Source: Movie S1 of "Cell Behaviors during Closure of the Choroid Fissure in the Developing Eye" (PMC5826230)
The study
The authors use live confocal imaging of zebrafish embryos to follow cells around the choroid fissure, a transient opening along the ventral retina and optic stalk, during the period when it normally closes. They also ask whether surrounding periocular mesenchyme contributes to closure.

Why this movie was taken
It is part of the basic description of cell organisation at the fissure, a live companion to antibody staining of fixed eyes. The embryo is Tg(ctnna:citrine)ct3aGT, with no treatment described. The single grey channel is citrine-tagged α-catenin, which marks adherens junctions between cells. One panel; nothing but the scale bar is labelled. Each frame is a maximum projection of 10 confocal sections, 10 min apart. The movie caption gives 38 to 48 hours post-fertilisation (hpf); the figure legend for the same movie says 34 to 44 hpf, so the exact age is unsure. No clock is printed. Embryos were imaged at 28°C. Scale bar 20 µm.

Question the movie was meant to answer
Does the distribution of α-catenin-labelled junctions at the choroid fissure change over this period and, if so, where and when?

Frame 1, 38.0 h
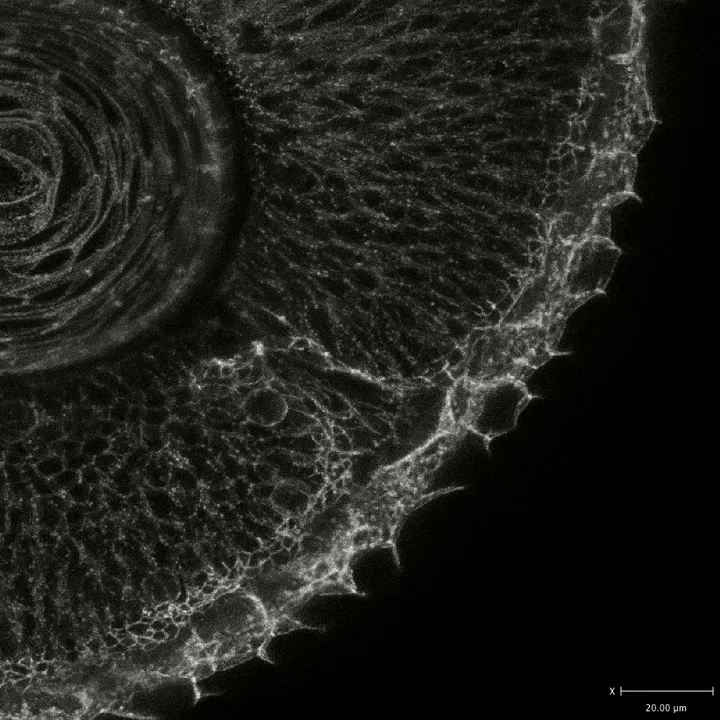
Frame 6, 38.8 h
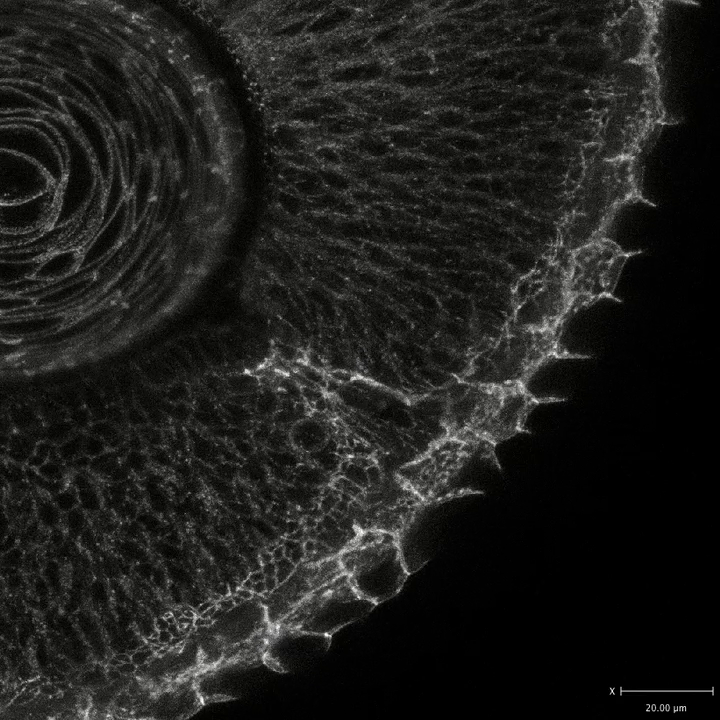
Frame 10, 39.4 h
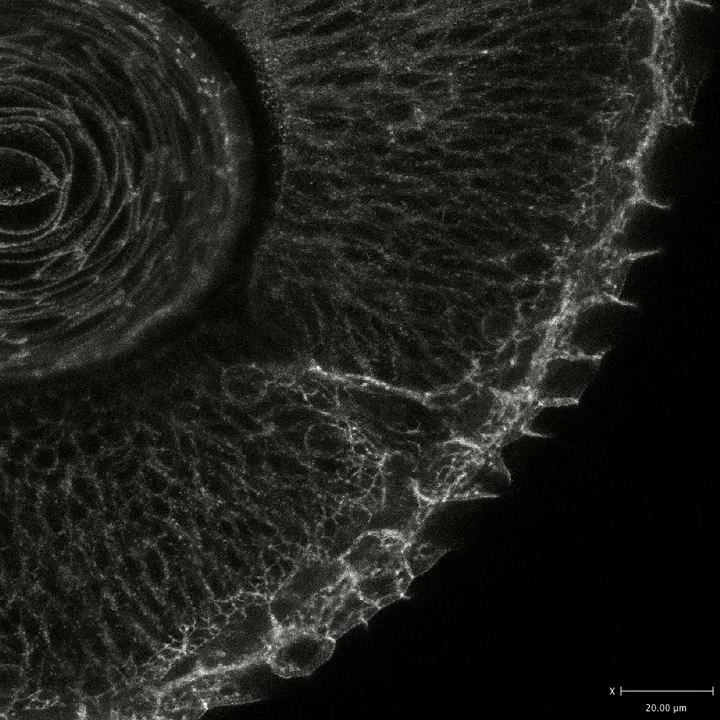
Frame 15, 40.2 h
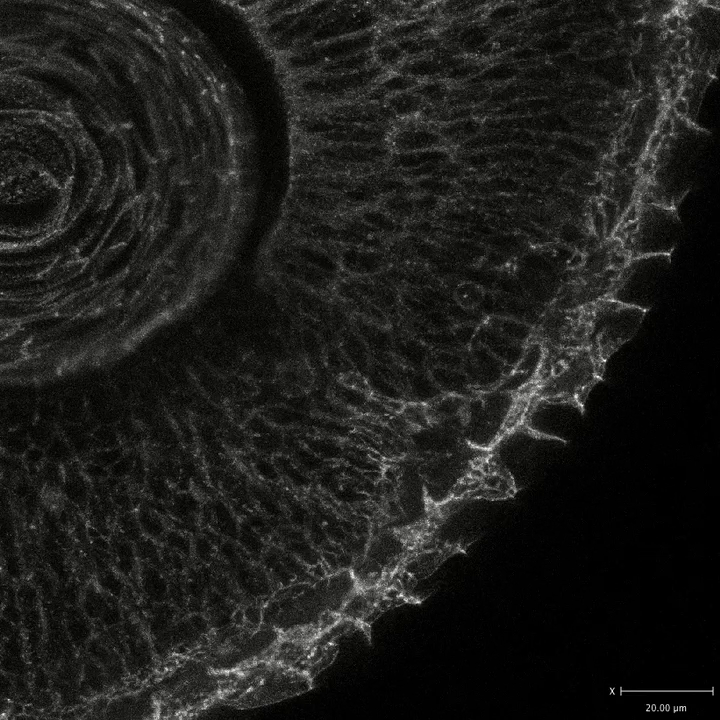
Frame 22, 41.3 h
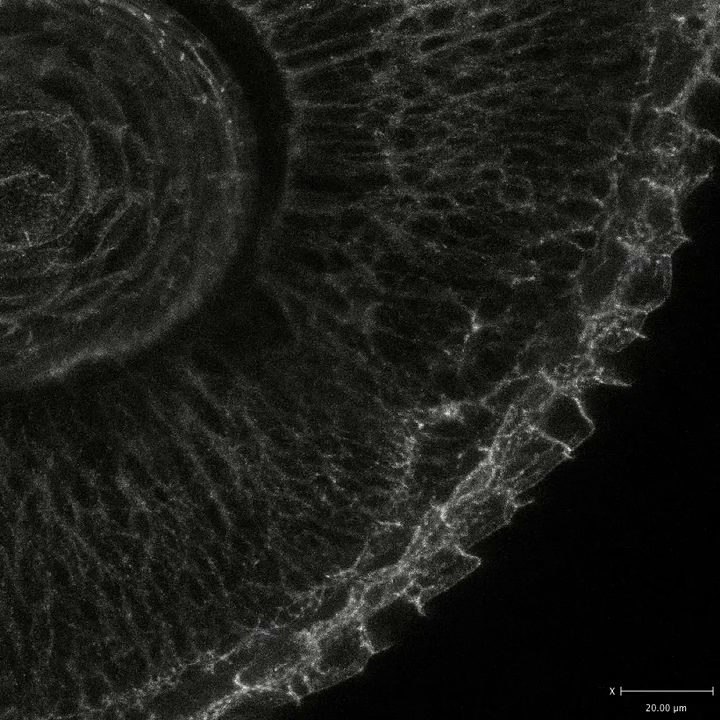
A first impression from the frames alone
Margin junctions are lost from the lens side outward, leaving a continuous-looking retinal array. Seen: the strong line of one lobe and the mesh of the other reach close to the lens at 38.0 h. Their inner ends fade where they lie, the line breaks into beads by 40.2 h, and both converge on one apex near the outer surface by about 41.3 h. Radially ordered cells fill the zone they vacate. Earlier notes put the front's shift at about 35 µm from the lens rim, against about 13 µm for the outer eye surface. Inference: margin cells lose or redistribute their α-catenin as they integrate, in an inner-to-outer order. The dependence on depth is unresolved, so the time course could partly be a spatial gradient along the fissure.

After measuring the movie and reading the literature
Eye-seam junctions clear from the inside outward
In the one zebrafish eye filmed with this junction label, the bright cell junctions lining the closing gap disappear first next to the lens and last near the back of the retina over about three hours, as the authors themselves report from this movie.

The choroid fissure is a slit in the ventral eye whose two lips must fuse so that the retina forms a complete ring. The first reader said that α-catenin junctions along the lips vanish from the lens side outward. Two tests that the cellular reading needs cannot be run: the depth stack is not available, and no label follows individual margin cells.

The observation itself holds in the one α-catenin movie, 1 of 1. The inner edge of the bright junctions moves from 45.7 to 85.1 µm from the lens centre between frames 1 and 21, while the apical mesh of nearby retina moves 10 µm. Relative to flanking retina, signal is lost in the inner, then middle, then outer bin. Local texture moves less than 5 µm, so the inner junctions mostly fade where they lie. The upper line breaks up at frames 13-17, and radial cells occupy the cleared zone.

Several measurements are less tidy. The line was fragmented at frame 1 and consolidated before breaking. The outer bin brightened first. The front is not strictly monotonic and depends on threshold around frames 13-17, and one control sector gave a signal after frame 13.

The interpretation is partly supported. Section level or lens growth changes lens texture during the event, with correlation to frame 1 down to 0.18 by frame 16. Because fusion also varies along the fissure, drift could imitate part of the advance, and fading without movement fits drift too. Drift is less likely as the main cause because hour-to-hour lens similarity falls most around and after the end of clearing. Loss, reorientation and integration of junctions or cells are inferred, not seen.

Of three other movies opened, only S2 has an apical marker. Its lips converge on one apex, which then retracts only a few micrometres, unsteadily and while dimming. S3 and S5 cannot test the claim.

The paper already reports the finding: the abstract gives the inner-to-outer gradient, the Results cite this movie, and Figure 1B-F shows the same sequence. Eckert and colleagues, with N-cadherin-GFP, report connected apical domains and pioneer cells integrating into neural retina; a review describes the realignment.

This is therefore the movie's intended result. New here are only a front measurement in one eye and a caution about depth. A timing difference between lips was checked and changes sign between frames.

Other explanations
1. Changing section level across a proximo-distal gradient, about 17% as the main cause. For: lens correlation with f1 falls to 0.18 by f16, and later frames show a different lens level; the paper reports such a gradient. Texture that fades without moving fits this rival as well as true loss in place. Against: 1 h lens correlation is 0.57-0.69 up to the interval starting f16, 0.46 at f19 and 0.31 at f22, so the largest change comes as clearing ends; lens growth also lowers it. Not excluded. 
2. Bleaching or depth dimming, about 1%. Against: same-frame flank normalisation, and the outer bin rises while the inner falls. 
3. Margin cells carried outward with their junctions: not separable by label, but bulk texture moved at most 4.7 µm, so large bulk transport is disfavoured; individual cell movement is untested. The paper leaves fate open; Eckert et al. report integration into neural retina.

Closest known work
PMC5826230 (source, opened): same movie and same conclusion; left as new is only a front measurement in that one movie. PMC7215994 (Eckert 2020, opened): nearest independent result, live N-cadherin-GFP in zebrafish fissure, n = 3, from 32 hpf; apical domains become connected, pioneer cells turn about 90 deg and integrate into neural retina, fusion runs proximal to distal. It differs in marker and in emphasising first contact. PMC7829581 (review, opened): junctions align at the fusion plate, then realign along the subretinal space, citing the source. PMC12183768 (mouse Shroom3, opened): polarity must be re-established after fusion. PMC3519883 (mouse α-catenin and fissure closure; search abstract only, not opened).

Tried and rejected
Two automatic front traces in Movie S2 failed on white tracking dots and bright skin; a masked apex profile was used instead, but its lens-edge readout sat at the window limit and was discarded. The 1.5x threshold in the first main-movie script gave jumping values. One script returned nothing and was rerun. Saturation and repeated frames were ruled out. A lip-timing difference was examined and found inconsistent in sign.

